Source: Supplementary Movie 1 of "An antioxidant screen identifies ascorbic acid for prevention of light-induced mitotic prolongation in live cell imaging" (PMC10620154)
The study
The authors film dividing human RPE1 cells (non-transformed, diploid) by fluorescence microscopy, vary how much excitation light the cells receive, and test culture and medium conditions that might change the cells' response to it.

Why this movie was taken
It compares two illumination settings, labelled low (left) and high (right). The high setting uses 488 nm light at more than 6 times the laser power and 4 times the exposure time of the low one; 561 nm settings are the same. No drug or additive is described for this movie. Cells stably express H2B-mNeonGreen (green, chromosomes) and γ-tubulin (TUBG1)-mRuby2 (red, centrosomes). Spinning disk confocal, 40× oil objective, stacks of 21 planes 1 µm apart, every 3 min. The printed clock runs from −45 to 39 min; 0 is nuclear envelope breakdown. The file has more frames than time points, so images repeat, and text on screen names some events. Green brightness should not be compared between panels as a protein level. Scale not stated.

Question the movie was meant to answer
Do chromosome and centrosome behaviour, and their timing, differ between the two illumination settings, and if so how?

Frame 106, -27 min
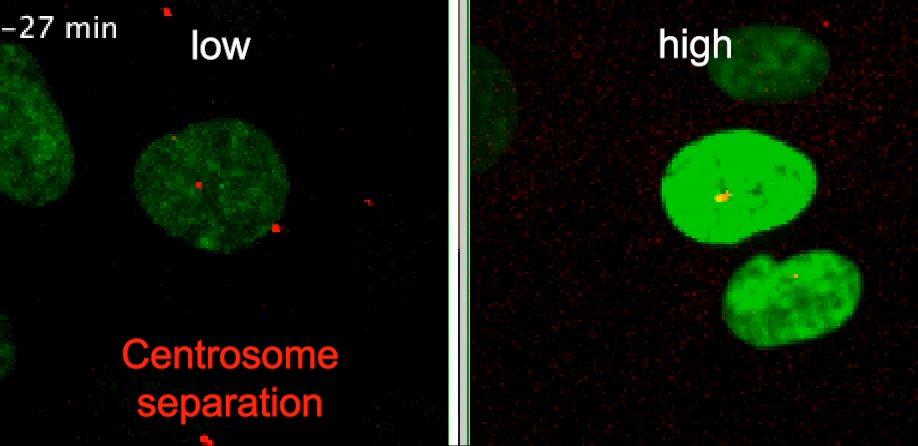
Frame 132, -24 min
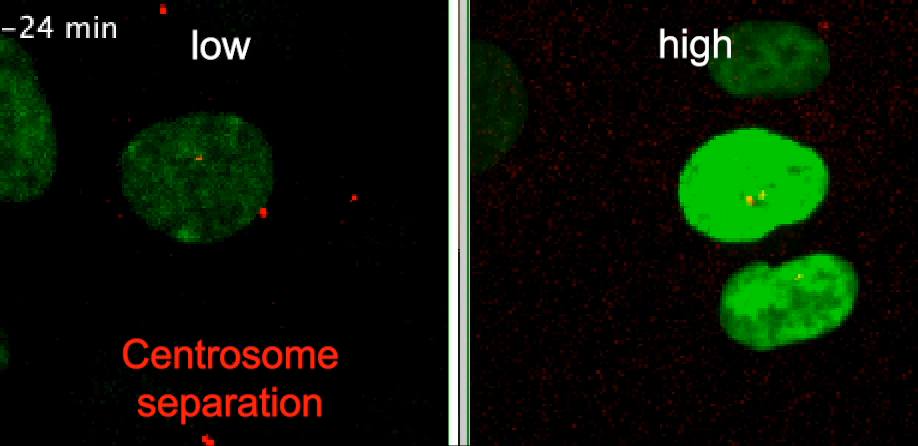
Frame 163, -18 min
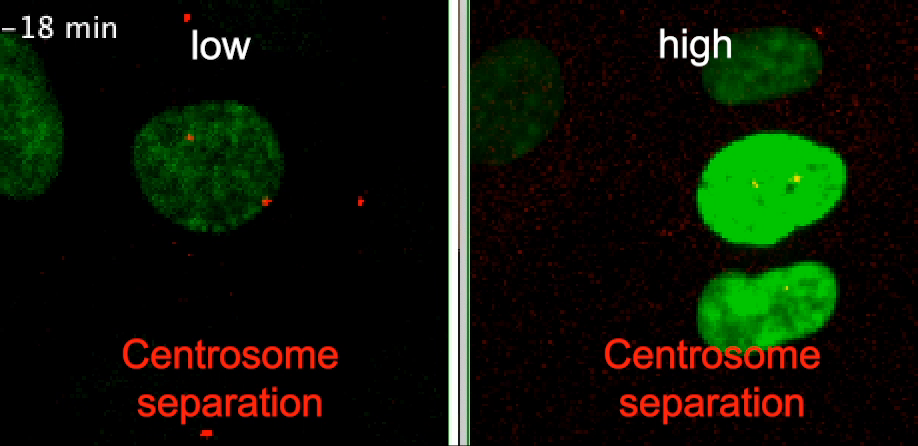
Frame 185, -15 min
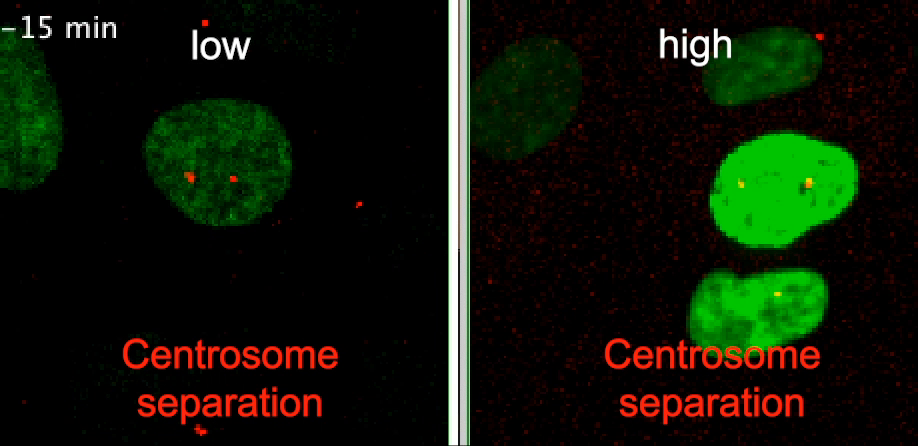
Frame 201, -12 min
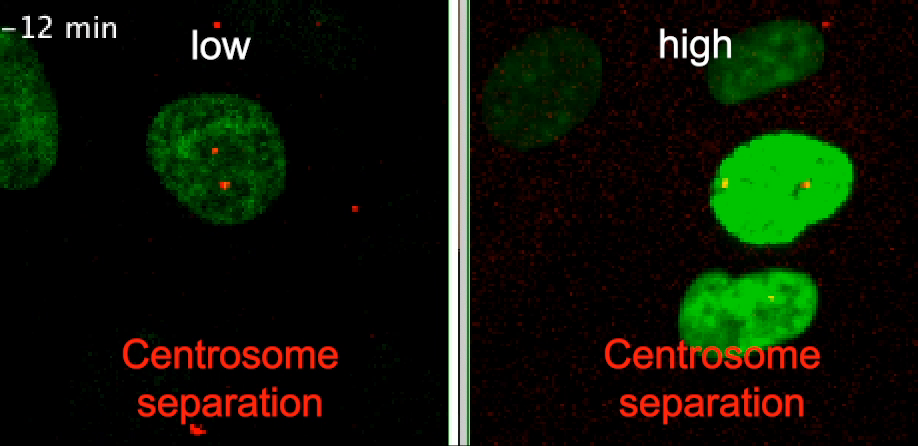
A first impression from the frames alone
The whole centrosome sequence looks shifted by about 9 to 12 minutes, and envelope breakdown is the step out of phase. In both cells the projected γ-tubulin spacing widens, shrinks, then reopens. In low light, separation is labelled at -30 min, the widest prophase spacing is near -18, the minimum near -6, and the sets are apart at 18. In high light the same points fall near -18, -9, 3 and 27. Widest to narrowest takes about 12 min in both cells, and narrowest to visible segregation about 24 min in both. This extends the equal 48 min between labels. If the cells are aligned on centrosome separation, most steps coincide and the high-light envelope breaks down earlier in the sequence. Guess: the centrosome and segregation programme keeps its pace, and what differs is when breakdown falls within it. The longer breakdown-to-anaphase time would then partly be make-up time, not a slowed spindle. One cell per setting, 3 min sampling and projected distances could produce the match by chance.

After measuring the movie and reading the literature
Two light-induced timing shifts cancel only on average
In the eight bright-versus-dim comparisons printed for these human cells, bright blue light shortened the gap from centrosome separation to nuclear envelope breakdown and lengthened the gap from breakdown to chromosome segregation, and the two changes cancelled on average but within 3 minutes in only three of the eight.

What is missing comes first: no per-cell pairs of intervals, no z data and no envelope marker were available. Compensation within a cell, and its cause, are untested.

The reader's landmarks hold in Movie 1, one dim and one bright cell. Labelled separation falls at -30 and -18 min, widest spacing at -18 and -9, narrowest at -6 and +3, visible segregation at 18 and 27. The curves match best at a 12 min lag (0.77). Yet the lags range from 9 to 15 min, the bright dip is shallow, and separation to visible segregation is 48 against 45 min.

Other example cells agree less well. In Movie 3, separation and segregation labels give 48 min for dim and ascorbic acid, 42 for bright and Trolox. With Movie 1 labels and the seven rows of Supplementary Fig. 2a, 4 of 4 dim or ascorbic acid examples show 48 min; bright examples without ascorbic acid show 48 in 4 of 9, 42 in 4 and 36 in 1. These are chosen cells, mostly labelled on 6-min stills. The minimum reached +3 in 0 of 2 late-separating Movie 3 cells: about -3 in bright (-6 unresolved), 0 with Trolox, which leans the reader's way. The dim cell is already narrow at -18. The dip probably reflects axis tilt; RPE-1 centrosomes take the shortest nuclear axis before breakdown.

The printed means give the strongest support. In 8 of 8 bright/dim comparisons separation to breakdown shortens (mean 6.3 min) and in 8 of 8 breakdown to segregation lengthens (7.1). The total changes by +0.8 min (95% CI -3.2 to 4.8). It stays within 3 min in only 3 of 8, with a range of -6.1 to +7.6. The reader's refuter, a longer total, is not met on average.

Several results oppose a fixed programme. The two shifts are inversely related (r = -0.62, p = 0.10), where make-up predicts the reverse. α-Tocopherol at 50 µM shortens separation to breakdown by 8.4 min without changing mitotic duration. Slopes are -0.61 over 29 groups and -0.35 over 20 bright groups without ascorbic acid, not -1. Ascorbic acid under bright light restores both intervals, which argues against biased breakdown calls.

The source reports both shifts and suggests DNA damage; only their sum is new. A link between separation and mitotic timing is already cited in PMC10791920. I keep an approximate cancellation of means in these eight comparisons; a fixed clock is unlikely.

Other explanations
1. Separate damage to each step (authors suggest DNA damage as common cause). For: the two shifts do not rise together over 8 comparisons (r = -0.62, p = 0.10), opposite to make-up time. For: 50 µM α-tocopherol moves separation from -27.8 to -19.4 (marked *) while duration stays 27.3 (n.s.), so the total falls 8.4 min; the two intervals can come apart. Neutral: ascorbic acid restores both. 50%, overlapping with the best explanation.
2. Fixed programme with early breakdown and make-up time (the reader's guess). For: mean sum +0.8 min; SD of sums over 29 groups 3.2 min. Against: the α-tocopherol result; zeaxanthin 10 µM total up 4.1 and NAC 1 mM down 5.7 against their high controls; low/high totals change by -6.1 to +7.6; slope of duration on separation -0.61 over 29 groups and -0.35 over 20 high groups without ascorbic acid, where a fixed total needs -1; the example intervals below. 10%.
3. Breakdown called early in saturated green: would shorten one interval and lengthen the other. Against: ascorbic acid under the same high light gives -29.4 and 19.8 min, the low values. No envelope marker, so not excluded for a single cell. 10% as whole cause.
4. Chance choice of two cells plus projection tilt, for the matching maxima and minima: 65%.

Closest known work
Nearest: PMC10620154, the source (opened): reports both shifts. Left as new: only their addition, and that the sum is near constant on average but not in each comparison.
PMC10791920 (passages opened): RPE-1 centrosomes take the shortest nuclear axis before envelope permeabilization; cites Nunes 2020 for an effect on mitotic timing and Kaseda 2012 and Silkworth 2012 for fidelity and progression. Same: link from preparation to later progress, and a geometric reason for a dip. Differs: light dose not its question.
PMC7262599 (passages opened): separation is reversible, centrosomes can congress under the nucleus, and separation need not be coordinated with breakdown; U2OS, not light dose.
PMC3507165 (Kaseda 2012): tried, not available; not used as evidence.

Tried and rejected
Held frames as source of the lag: rejected. Biased breakdown calls as whole cause: disfavoured. Shifted minimum in Movie 3: 0 of 2 late cells reach +3, though Trolox at 0 leans that way and the low cell is already at 9 px at -18, so the minimum is a poor clock. Strict constant total: contradicted by α-tocopherol and 5 of 8 comparisons. Automatic pairing failed for the Movie 3 high cell because of its label; spots came from a check and images 16 and 24, with no resolved pair at -6. Means only: raw values and medians not extracted. Six searches (28-31, 36, 37) showed no title or opening reporting a constant separation-to-anaphase time under light; this is a limited search.

